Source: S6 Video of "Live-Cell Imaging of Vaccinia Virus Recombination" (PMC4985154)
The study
The authors use live confocal microscopy of monkey kidney BSC-40 cells infected with engineered vaccinia viruses to time genetic recombination relative to other stages of infection. Vaccinia replicates its DNA in cytoplasmic sites called factories.

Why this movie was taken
It is a timing reference, not a recombination test. The cells constitutively make mCherry-cro, a fluorescent DNA-binding protein that labels cell and viral DNA. They are infected (MOI 5 according to the paper) with a virus whose A5 core protein, expressed under viral control, is fused to YFP. Because A5 is a virion component, incoming particles may carry YFP too. Panels, left to right: mCherry-cro (inverted grey, darker is brighter signal), YFP (inverted grey), merged (mCherry-cro red, YFP green). Spinning-disc confocal, one image per 5 min; printed clock in h:min, 1:05 to 10:00, apparently post-infection. Many video frames are repeats. Arrows added by the authors mark events of interest. No scale bar is visible in the end frames.

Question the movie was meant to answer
When and where does newly made A5-YFP become detectable, relative to the first visible viral factories?

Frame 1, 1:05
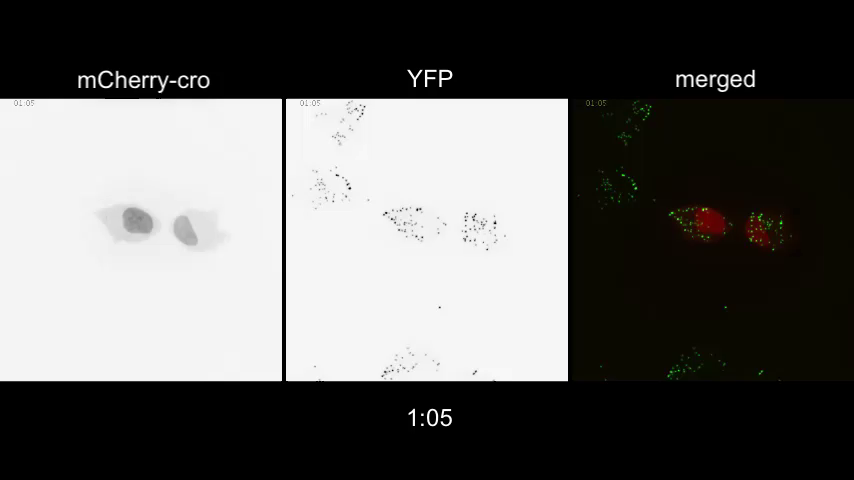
Vaccinia is a DNA virus that never uses the host nucleus for replication. Its core enters the cytoplasm carrying its own transcription machinery, makes early proteins and then uncoats. The released genome is copied in a cytoplasmic factory, and in vaccinia generally, late genes, including those for virion structural proteins, are switched on only once DNA replication has begun. The experiment follows two steps of that sequence: mCherry-cro should reveal a factory once enough viral DNA accumulates, and A5-YFP should report new core protein.

At 1:05 the cells are still in the entry or early phase. In the two labelled cells, mCherry-cro is concentrated on nuclear DNA, with a weak cytoplasmic background that is probably unbound protein, and no cytoplasmic DNA focus is visible. YFP is already present as dozens of discrete puncta per cell, most likely A5 carried in by the inoculum. These dots outnumber the nominal five infectious units per cell, plausibly because many particles are non-infectious; this image cannot tell surface-bound virions from internalised ones or free cores. Similar clusters mark neighbouring cells with no detectable mCherry-cro, whose factories would go unseen. New synthesis must therefore be recognised as YFP rising above this inherited speckle, probably as diffuse or factory-associated signal.

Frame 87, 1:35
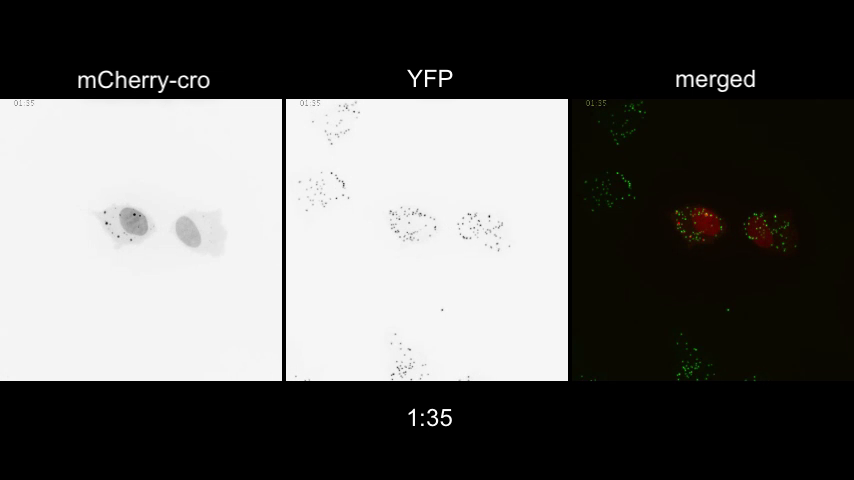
The left cell has begun accumulating viral DNA in its cytoplasm: the first faint mCherry-cro speck, marked by the authors near the cell edge at 1:10, is followed by a few weak foci at 1:20 and about a dozen, several of them dark, by 1:35. The first specks may be single uncoated genomes that cro can now bind. Their strengthening within 15 minutes probably reflects replication, although more cro loading onto exposed DNA could contribute. Separate foci fit the known pattern in which individual incoming genomes found their own factories. Those overlying the nucleus probably lie above or below it, since vaccinia replicates in the cytoplasm.

The right cell lags, with only barely visible specks, so onset is not synchronous even between neighbours. A5-YFP remains as discrete puncta in both cells, without a diffuse or factory-shaped rise. Visible factories therefore precede detectable new A5 in the left cell, as expected if late expression awaits DNA replication.

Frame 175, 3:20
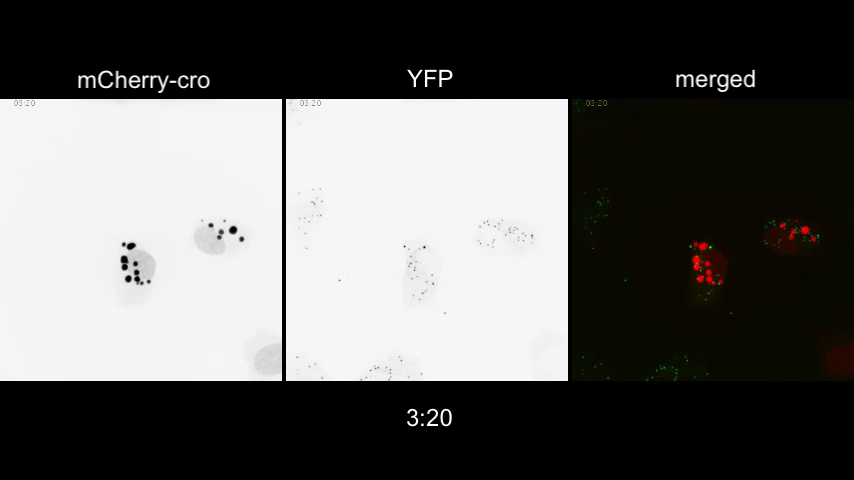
Both cells are now in the main DNA-replication phase. In the left cell, mCherry-cro specks have grown into about ten dense factories beside or overlying the nucleus, with roughly two-thirds of their 3:20 area reached by 2:30. The right cell, whose specks became clear around 1:40, about 25 minutes after the left cell's, follows with fewer large factories while several faint foci persist or disappear. Neighbouring foci meet and become single larger bodies in both cells, notably in the right cell between 2:10 and 2:45. This suggests that factories coalesce as well as enlarge by replication, though overlap in depth could mimic some contacts.

Nuclear mCherry-cro halves by about 3:05, while each cell's total signal stays roughly constant. Protein is therefore probably moving from the nucleus onto viral DNA; bleaching alone would have lowered the total. Inherited A5-YFP puncta become sparser and weaker, but a stationary particle outside the cells loses about half its signal too, so bleaching can explain this without core breakdown. A faint cytoplasmic YFP haze appears, but a cell entering the field with no factory in view shows a similar trace, so it is not secure evidence of new A5. No factory-associated YFP is evident, more than two hours after the left cell's first focus.

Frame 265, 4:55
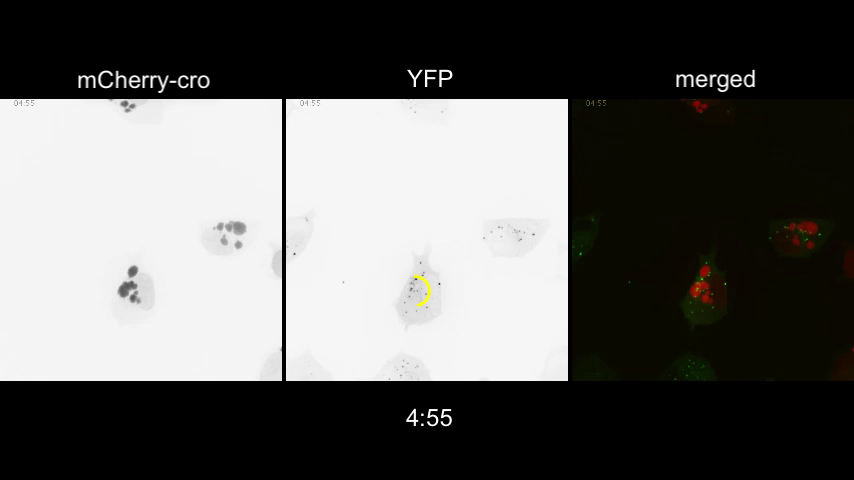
Late gene expression is now probably under way: new A5-YFP is accumulating as soluble protein, before recognisable new particles. In the left cell the cytoplasmic haze is nearly level until about 4:05, strengthens from about 4:10, three hours after the first viral DNA speck, and by 4:55 fills the cell to its thin processes while sparing the nucleus. The right cell's haze follows from about 4:20-4:35, and neighbours without visible mCherry-cro brighten too. The authors' arc brackets the factory region, perhaps marking early A5 there, but the puncta make factory enrichment hard to confirm. The neighbour at the lower right brings dense mCherry-cro bodies into view from 3:35, so it is probably infected as well and cannot serve as an uninfected control.

The factories change as well. Compact spheres swell, become paler and lumpy, and crowd into a cluster beside the left nucleus. In the right cell, factory area more than doubles while its summed mCherry-cro rises slightly, so the paling there is mainly the same cro spread over a larger, looser body. Their DNA may be loosening for late transcription and assembly. The left cell's factories also lose total signal, so bleaching or protein loss adds to their fading.

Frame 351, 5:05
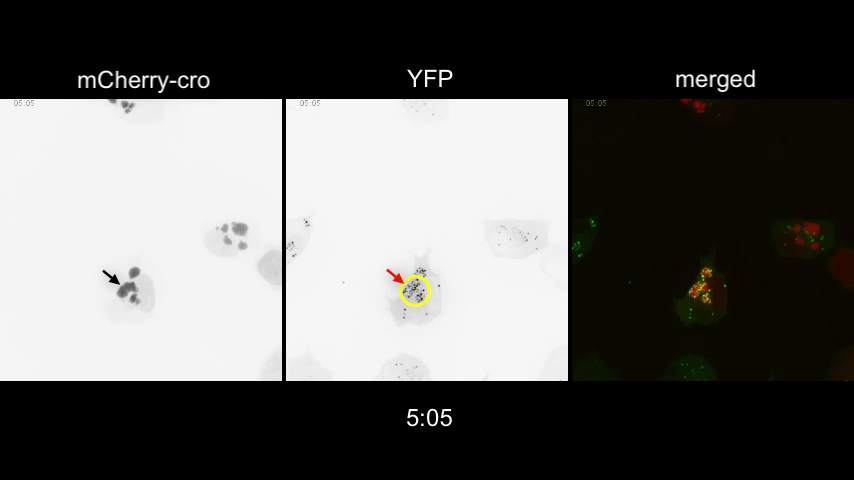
The left cell has moved from holding soluble A5 to concentrating it at its factories, probably as core protein enters assembling virions. At 5:00 faint A5-YFP specks crowd the factory cluster, and by 5:05 they are dozens of strong dots over and around the mCherry-cro bodies, including the separate upper factory. This is the first secure factory-associated A5, about 3 h 50 min after the cell's first viral DNA speck. So rapid a rise suggests that A5 already made during the haze phase is condensing into many sites at once. The dots could be immature virions, since core proteins are packaged there in vaccinia, but A5 aggregates would look similar at this resolution.

The factories barely change, so their DNA is not visibly used up as the dots form. A neighbour without detectable mCherry-cro also gains strong puncta by 5:05, whereas the right cell keeps only scattered ones despite its large factories. This argues against a field-wide focus shift and shows that cells reach this step at different times.

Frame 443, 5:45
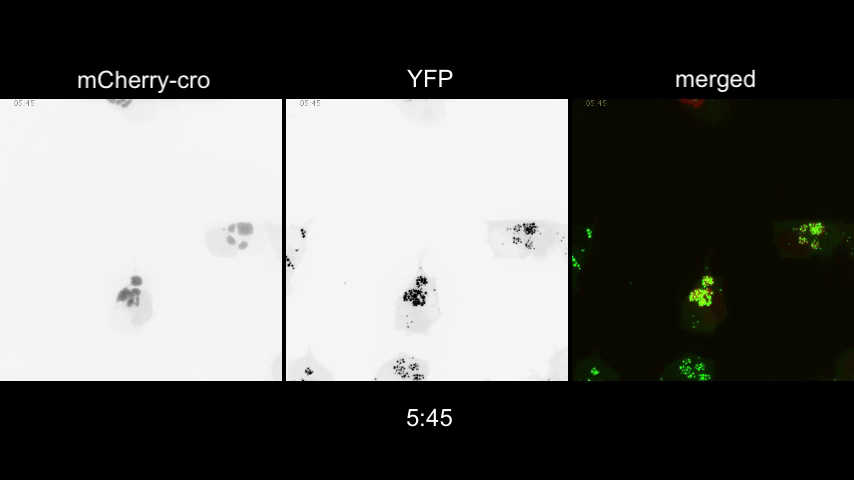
The right cell now makes the same switch, from soluble A5 to A5 concentrated at its factories. It keeps only haze and scattered puncta through 5:30. Faint A5-YFP specks then appear over the factories at 5:35, and by 5:45 strong clusters follow the outlines of its mCherry-cro bodies. The first dots come about 3 h 55 min after its viral DNA specks became clear at 1:40, close to the left cell's 3 h 45 min from its own clear focus at 1:15, so the lag between the cells probably reflects mainly when replication began in each. The lower cell, without detectable mCherry-cro, switches at the same time; its grouped dots probably mark unseen factories.

In the left cell, A5 dots intensify and crowd together until they nearly cover the factories, while the cytoplasmic haze falls by about a third by 5:30 and then levels off. That fits recruitment from the soluble pool, but the right cell's haze hardly falls as its dots form, so continued synthesis probably contributes; bleaching alone would not brighten the dots. Factory DNA dims only slightly and keeps its outlines, so assembly has not visibly dismantled the factories. Individual virions cannot be resolved here.

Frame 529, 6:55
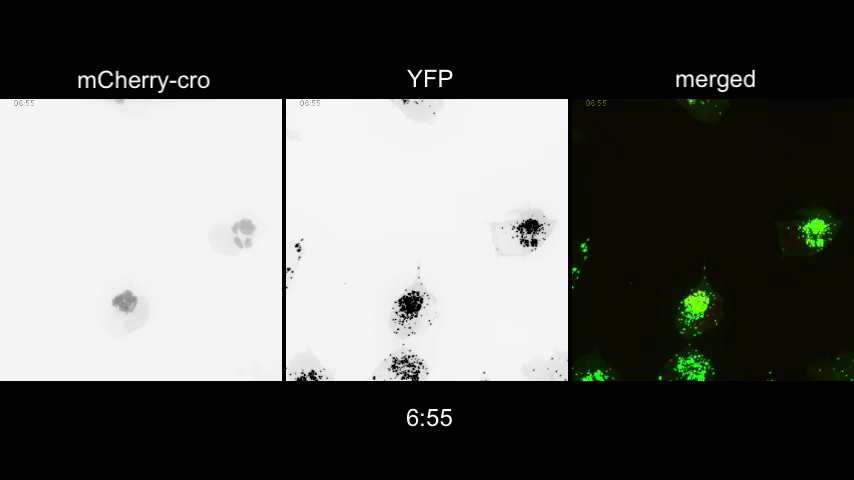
The left cell has moved from concentrating A5 at its factories to distributing A5-bearing particles through its cytoplasm. A handful of dots leave the factories between 6:05 and 6:25. By 6:35 a spray of about two dozen reaches into the cell body, and by 6:55 dots surround the cluster, with one in the thin process. The lower cell's grouped dots also scatter, while the right cell shows only a modest halo by 6:55, in keeping with its later start. This is probably release of assembled virions: with this A5-YFP virus in fixed BSC-40 cells, mature particles lie mostly outside factories (PMC6964908). Images minutes apart cannot show individual tracks or exclude dispersing A5 aggregates.

The factory-associated A5 grows denser even as dots leave, so assembly probably outpaces export. The left factories draw together into one lobed mass. Their mCherry-cro persists but pales, and the scattered dots lack visible cro, perhaps because packaged DNA is inaccessible or too scarce to detect. The cell at the upper edge gains its first strong A5 dots between 6:25 and 6:40, another late switch.

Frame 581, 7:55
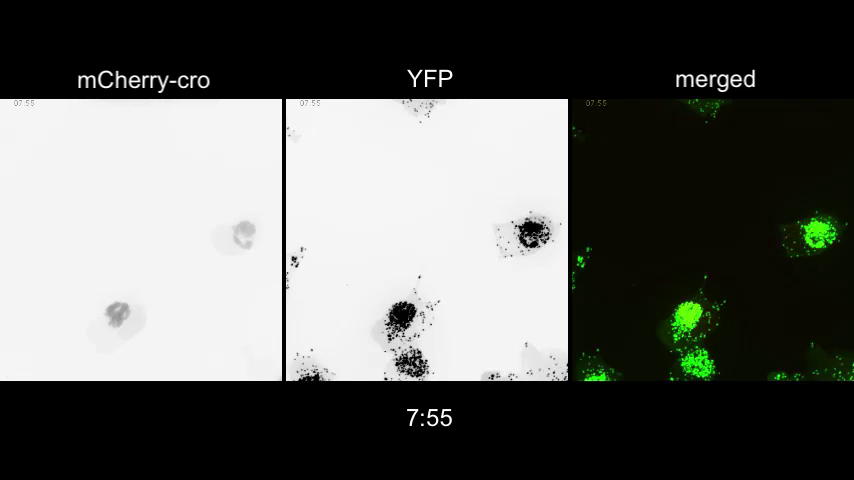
Both labelled cells are now assembling and exporting at once, though the right cell still trails the left. Its A5-YFP dots stay mostly near the factories until about 7:20, then reach the far side of the cytoplasm, across the nucleus, by 7:25-7:35, nearly an hour after the left cell's spray. This gap is longer than the 35 minutes separating their first factory dots, so export does not follow assembly after one fixed delay. In the left cell, more dots line the thin process, and from 7:35 others sit in peripheral extensions. This fits outward transport of virions, but A5 cannot show whether they are wrapped or have left the cell. The factory-associated A5 remains dense, so supply still keeps pace.

The factories reorganise: the right cell's separate bodies join into a ring around a pale centre, and from 7:35-7:45 the left mass opens into pale-gapped strands. Vaccinia factories are known to form late cavities containing viral mRNA and host translation factors (PMC6964908); crowding by assembling particles could also exclude DNA. mCherry-cro still fades, so DNA loss cannot be separated from bleaching. The upper-edge cell, switched on by 6:40, now holds many scattered dots.

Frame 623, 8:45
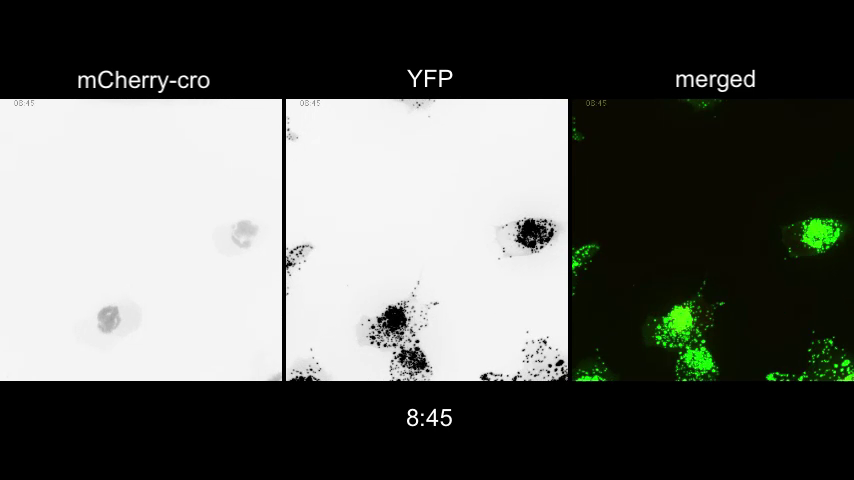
The left cell continues to assemble and export, and A5-bearing particles now reach a cytoplasmic lobe that held mostly A5 haze at 7:55. Dots fill the lobe from about 8:05 to 8:20; by 8:40 the cell pushes out a fresh margin beyond them that again holds haze and few dots, so soluble A5 seems to enter a new protrusion before particles do. A row of dots persists along the thin process. The central A5 mass remains dense, so assembly or retention probably still offsets departure.

Some A5 bodies also become larger, blob-like masses, most clearly in the lower-right neighbour from 8:20. Mature virions of this A5-YFP strain are known to cluster into large aggregates outside factories (PMC6964908), which would explain them, but A5 aggregates without virions would look the same here. As that neighbour's dots spread into its advancing edge, its cytoplasmic haze persists and slightly strengthens, so soluble A5 is not visibly used up.

The left cell's strands of viral DNA round up again but keep their pale gaps, and the factory covers slightly more area than at 7:55, so it is neither recompacting nor scattering. The right cell's broken ring persists. Its far cytoplasm holds somewhat fewer dots at 8:30-8:45; some may have moved back, out of focus or out of the cell.

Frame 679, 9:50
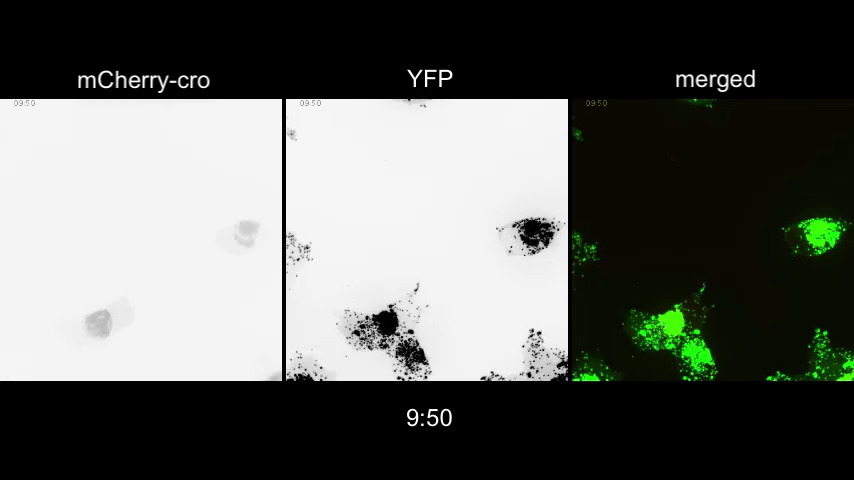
Both labelled cells remain in late assembly and dispersal, with no new stage evident. In the left cell, A5-bearing particles extend further into the lobe, nearing its edge by 9:15-9:30, and some gather at the tip of the thin process by 9:50. In the right cell, whose far cytoplasm had thinned of dots, A5 now outlines that margin from about 9:30. Particles are probably collecting near the cell surface, although A5 cannot distinguish wrapped, surface-bound and released virions; in fixed cells infected with this strain, wrapped virions sit near the periphery but are a small minority (PMC6964908).

The dense central A5 mass persists in both cells, so many particles or aggregates are still being made or retained there. The left factory spreads, covering about a quarter more area than at 8:45 while its gapped texture remains, and the right keeps its broken ring. mCherry-cro pales further in both, but viral DNA stays in one central region and has not visibly dispersed with the A5 dots.

The lower-right neighbour's haze keeps rising as the cell draws into a narrower shape, so thicker cytoplasm, continued A5 synthesis or both could be adding soluble signal.

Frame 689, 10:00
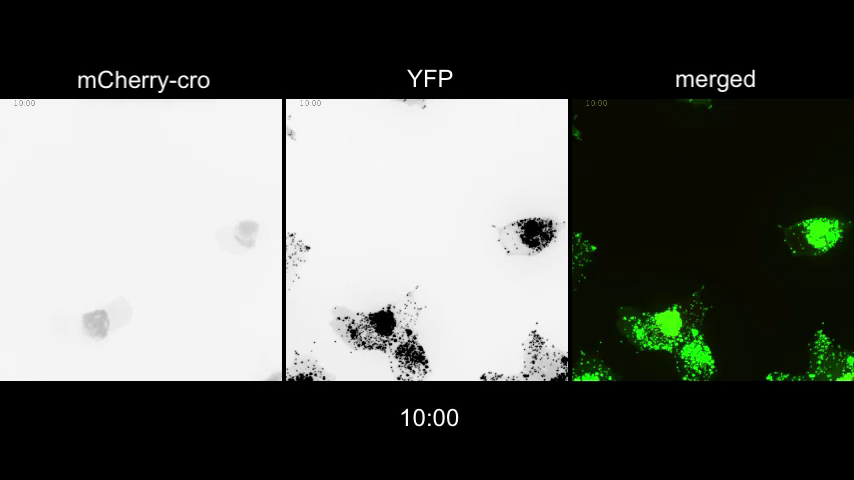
Infection stays in late assembly and dispersal to the end of the movie. A5-bearing particles keep being redistributed: the group at the tip of the left cell's thin process at 9:50 loosens into sparse dots by 10:00, so it was a passing accumulation and not a stable store. The cell's lobe pushes out a hazy margin holding few dots, as it did at 8:40, suggesting again that soluble A5 enters a new protrusion before particles do. A few isolated dots lie beyond visible cell edges; these could be released virions, but also particles on unseen thin processes or debris.

The dense central A5 and the broad, gapped left factory persist, while the gap in the right factory's ring becomes less distinct.

Overall, clear viral DNA foci precede the first factory-associated A5 dots by about 3 h 45 min in the left cell and 3 h 55 min in the right, with a cytoplasmic haze rising roughly an hour before the dots. That order fits late expression depending on DNA replication, though detection limits mean true synthesis probably begins earlier than the signal.

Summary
Vaccinia copies its DNA in cytoplasmic factories, then makes structural proteins and builds virions there. At 1:05, mCherry-cro marks only nuclei, and the A5-YFP puncta probably come from the inoculum. Viral DNA foci appear in the left cell from 1:10 and are clear in the right by about 1:40; by 3:20 they have enlarged and apparently merged into dense factories, while mCherry-cro shifts from nuclei to viral DNA. A cytoplasmic A5 haze strengthens in the left cell from about 4:10, probably reporting soluble new protein, as the factories swell and pale. A5 then concentrates at factories as bright dots, at 5:00-5:05 in the left cell and 5:35-5:45 in the right, probably as core protein enters assembling particles. Dots spread through the cytoplasm by 6:35 in the left cell and 7:25-7:35 in the right, consistent with virion export. Meanwhile the left factories gather, then open into gapped strands and spread, and the right ones form a ring; mCherry-cro pales through DNA changes, bleaching or both. At 10:00 dense central A5 persists in both cells, so assembly or retention continues alongside dispersal.

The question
New A5-YFP becomes securely detectable at the factories, about 3 h 45 min after the first clear viral DNA focus in the left cell (1:15 to 5:00; 3 h 50 min from the authors' faint speck at 1:10) and 3 h 55 min after it in the right (1:40 to 5:35). The haze is probably earlier new A5, spread through the cytoplasm from about 4:10 in the left cell and 4:20-4:35 in the right, which would shorten both delays to about 3 h. The movie answers the order clearly: factories come first. It answers the exact onset and first location only partly, because inherited puncta and haze obscure the start, detection lags synthesis, and only two cells are followed from first factory to late A5.

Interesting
1. A5 moves from haze to many factory dots within 5-10 minutes. Existing protein may condense or be packaged once an assembly threshold is reached. The abruptness is clear, the cause uncertain: the left cell's haze falls by about a third as its dots strengthen, but the right cell's hardly falls. Photoconverting A5 during the haze would show whether old protein enters the dots; rifampicin, which blocks virion assembly, and correlative electron microscopy would separate virions from aggregates.

2. The two cells' first clear foci are about 25 minutes apart, their factory dots about 35 minutes and their spread of dots nearly an hour. The focus-to-dot delays are similar, so replication onset may time assembly, while export seems less tightly tied to it. Confidence is low with two cells. Tracking hundreds, and delaying replication with a reversible inhibitor, would test whether the delays hold.

3. Between 3:20 and 4:55 the right cell's factories more than double in area while their total mCherry-cro barely rises, so their paling is mostly spreading of the same label; after 7:35 the left factory opens and widens again while A5 spreads. Viral DNA may be remodelled around translation cavities or assembling particles, without the factory breaking up. The area change is fairly secure, though depth could mislead. Low-dose z-stacks with translation-factor and assembly markers would help.

